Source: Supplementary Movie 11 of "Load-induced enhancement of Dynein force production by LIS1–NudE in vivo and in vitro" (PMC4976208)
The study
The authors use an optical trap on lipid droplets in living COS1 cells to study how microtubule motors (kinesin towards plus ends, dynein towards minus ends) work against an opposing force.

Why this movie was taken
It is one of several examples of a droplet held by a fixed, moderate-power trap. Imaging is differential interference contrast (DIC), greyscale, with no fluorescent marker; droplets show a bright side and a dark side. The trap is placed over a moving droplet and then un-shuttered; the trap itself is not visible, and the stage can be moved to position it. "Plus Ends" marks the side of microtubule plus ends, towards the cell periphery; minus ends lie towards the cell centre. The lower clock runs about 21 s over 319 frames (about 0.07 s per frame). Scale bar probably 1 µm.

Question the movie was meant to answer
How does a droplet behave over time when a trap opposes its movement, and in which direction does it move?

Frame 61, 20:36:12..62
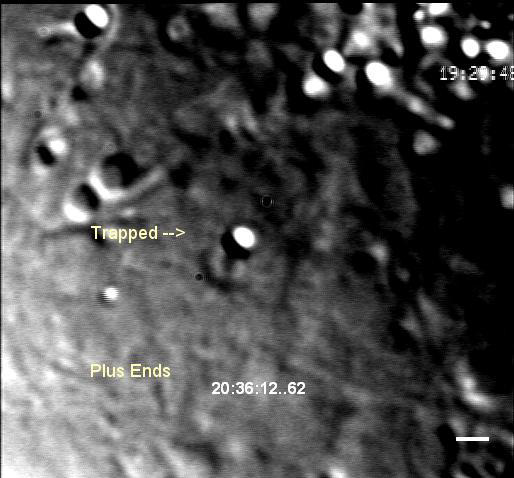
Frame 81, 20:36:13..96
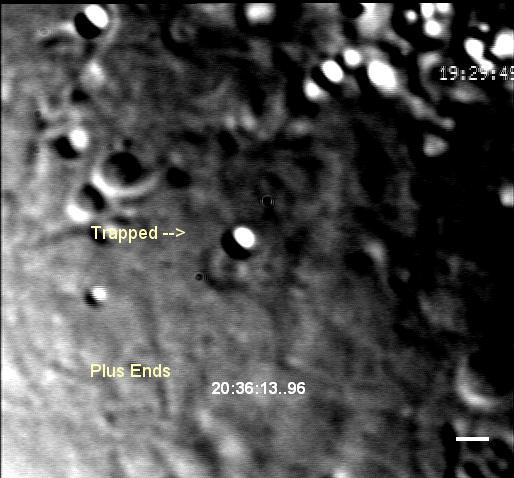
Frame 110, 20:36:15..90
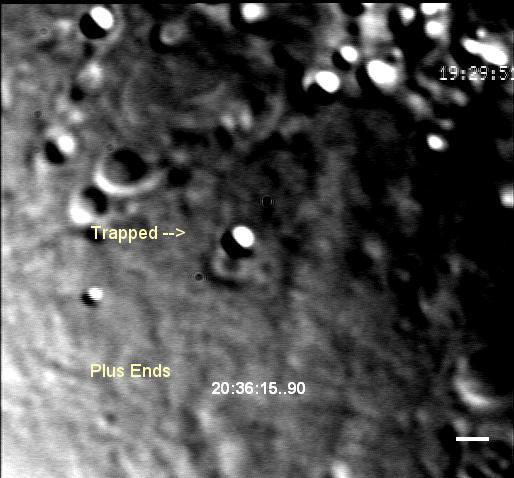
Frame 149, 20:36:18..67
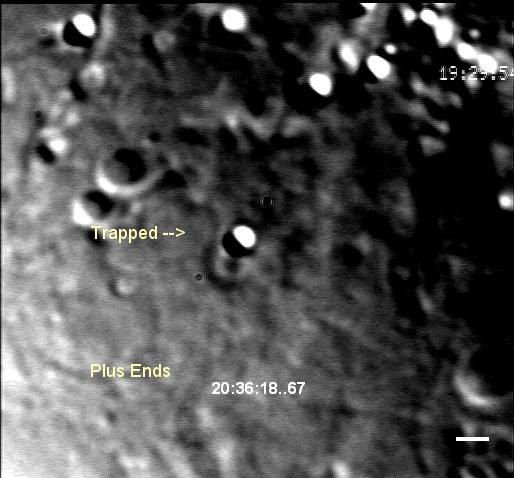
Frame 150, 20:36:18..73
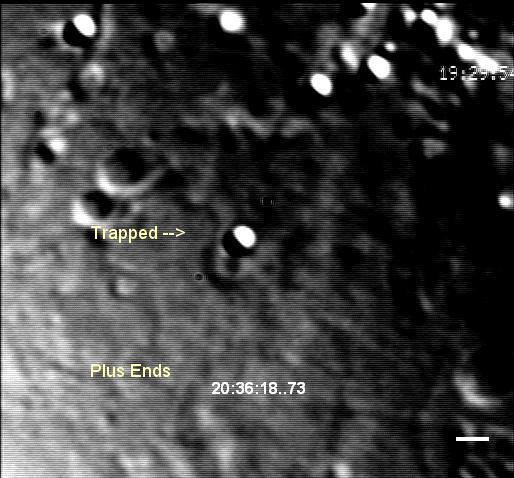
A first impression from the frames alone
The 8.5 s hold looks like motors producing almost no net force, not a stall at the later pulling force. Seen: the droplet stays within about 0.05 µm for some 8.5 s. In the same hold it later moves 0.13 and 0.16 µm (if the bar is 1 µm) and returns to its starting place after the second pull. Established: a trapped object sits off-centre in proportion to the load. Inference: the start and return position is probably the trap centre. Motors stalled at the later force should then have held the droplet visibly off-centre from the beginning. So the hold fits disengaged motors, or kinesin and dynein in near balance, better than a long stall, although my running notes left these open. It is striking because the same droplet was travelling at 0.6-0.7 µm/s until it was brought to the trap. Capture seems to have silenced its motors for seconds before a new set pulled. The laser position and stiffness are not shown, and laser power may have changed.

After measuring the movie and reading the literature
Trapped droplet waits near zero force before pulling
One lipid droplet caught in a laser trap sat within about 50 nm of the presumed trap centre for about eight seconds before pulling about 150 nm away, so it was probably waiting rather than stalled under heavy load, as the authors already describe for quiet periods between pulls; two of five droplets pulled straight after capture, so capture does not generally silence the motors.

What cannot be tested comes first: the movie gives neither laser centre nor stiffness, and video at about 15 frames per second cannot separate detached motors from balanced ones. The jitter comparison I could make showed no reduction during pulls and is inconclusive.

A moving lipid droplet is brought to a trap, held, and pulls three times before escaping. With the 33-pixel bar taken as 1 µm, it stays within 14 nm rms and 51 nm at most over frames 46-163, ending with a slow creep of about 25 nm. It then pulls to about 157 nm and to 184 nm, dropping back each time. The returns are less exact than claimed: the first stops about 43-62 nm short and misses the authors' 20% criterion; the second is near home along the pull axis but 30-45 nm to one side.

If drop-back marks the trap centre, an inference, the hold carried at most about a quarter to a third of the later displacement. A long stall at that force is very unlikely. Movie s10 is a useful control: that droplet is off-centre right after capture and snaps back about a second after the label, so early load is visible by the same measurement.

Counting capture to first pull, 3 of 5 droplets are quiet at first (this one, s9, s11) and 2 of 5 pull at once (s4, s10). This speaks against the first reader's wider suggestion that capture silenced the motors. So does Fig. 1e, where untrapped droplets also wait about 11 s between runs.

The paper already gives the narrower reading. Failed droplets return to the trap centre, and waits of about 10 s shorten to 6 s. Supplementary Note 5 says no force is needed to keep the droplet in the trap during these periods, and the discussion treats them as re-binding times. A study of phagosomes showed that motors are off in such inactive periods.

Left over is the wait from capture to first pull, which I did not find plotted, and one change of direction, from -27 to 71-85 degrees. These concern one droplet and have an ordinary explanation in a normal pause.

Verdict: a real waiting period in this droplet, rightly judged not to be a heavy stall; whether motors were detached is untested, and the behaviour is already described by the authors.

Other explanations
Kinesin-dynein near balance, both engaged (about 15%). For: position alone cannot exclude it. Against: balance must hold to about 50 nm for 8 s; trapped phagosomes in inactive periods had no motors engaged (different cargo). Untested here.
Weak tether or partial engagement at low load (about 10%). For: creep before pull 1, incomplete return 1, sideways shift later. Against: mean position within about 10 nm for the first 6-7 s.
Sustained stall at the later force (under 3%). Against: no matching offset, two drop-backs towards the hold position, and s10 shows what an immediate load looks like.
Laser power lowered before pull 1 (about 2%). For: not excluded by the movie. Against: the paper describes an unmoving moderate-power trap, and the droplet drops back twice.
Spontaneous pause unrelated to capture: compatible with the best explanation and not separable from it; unperturbed mean interval about 11 s.
Tracking or stage artefact: unlikely for the pulls; two trackers agree and the one neighbour tracked stably (the vacuole) shows no such jumps, though three other reference trackers were noisy or lost target.

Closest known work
PMC4976208 (source, opened) is nearest: same droplets and trap; reports and plots zero-force waits between attempts and reads them as detached cargo. Left as new: only the wait from capture to first pull in one droplet.
PMC5954897 (opened at relevant passages): phagosomes in a trap, 'inactive periods' at the trap centre, fluctuations match cargo away from microtubules, so no motors engaged; inactive times plotted. Same idea, properly tested; different cargo, mostly purified.
PMC6335402 (opened at relevant passages): follow-up on COS-1 droplets, centred on force and persistence.
PMC12937800 (search opening only): argues pauses of cargo are active motor-driven states; an opposing view, not tested here.
PMC10662051 (search opening only): reconstituted vesicles show runs, pauses and reversals.

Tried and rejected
Capture generally silences motors: rejected, s4 and s10 pull at once. My first reading of s10 as quiet from capture was wrong: I had started its clock after the snap-back; corrected in a check. Jitter as a test of bound motors: uninformative. Drift correction from neighbours: most reference trackers drifted or lost target, so camera-frame position is used. Match to Fig. 1b trace: event times and heights differ. Exact return to start: rejected. Literature search beyond the first query found no separate report of capture-to-first-pull waits; a limited search.

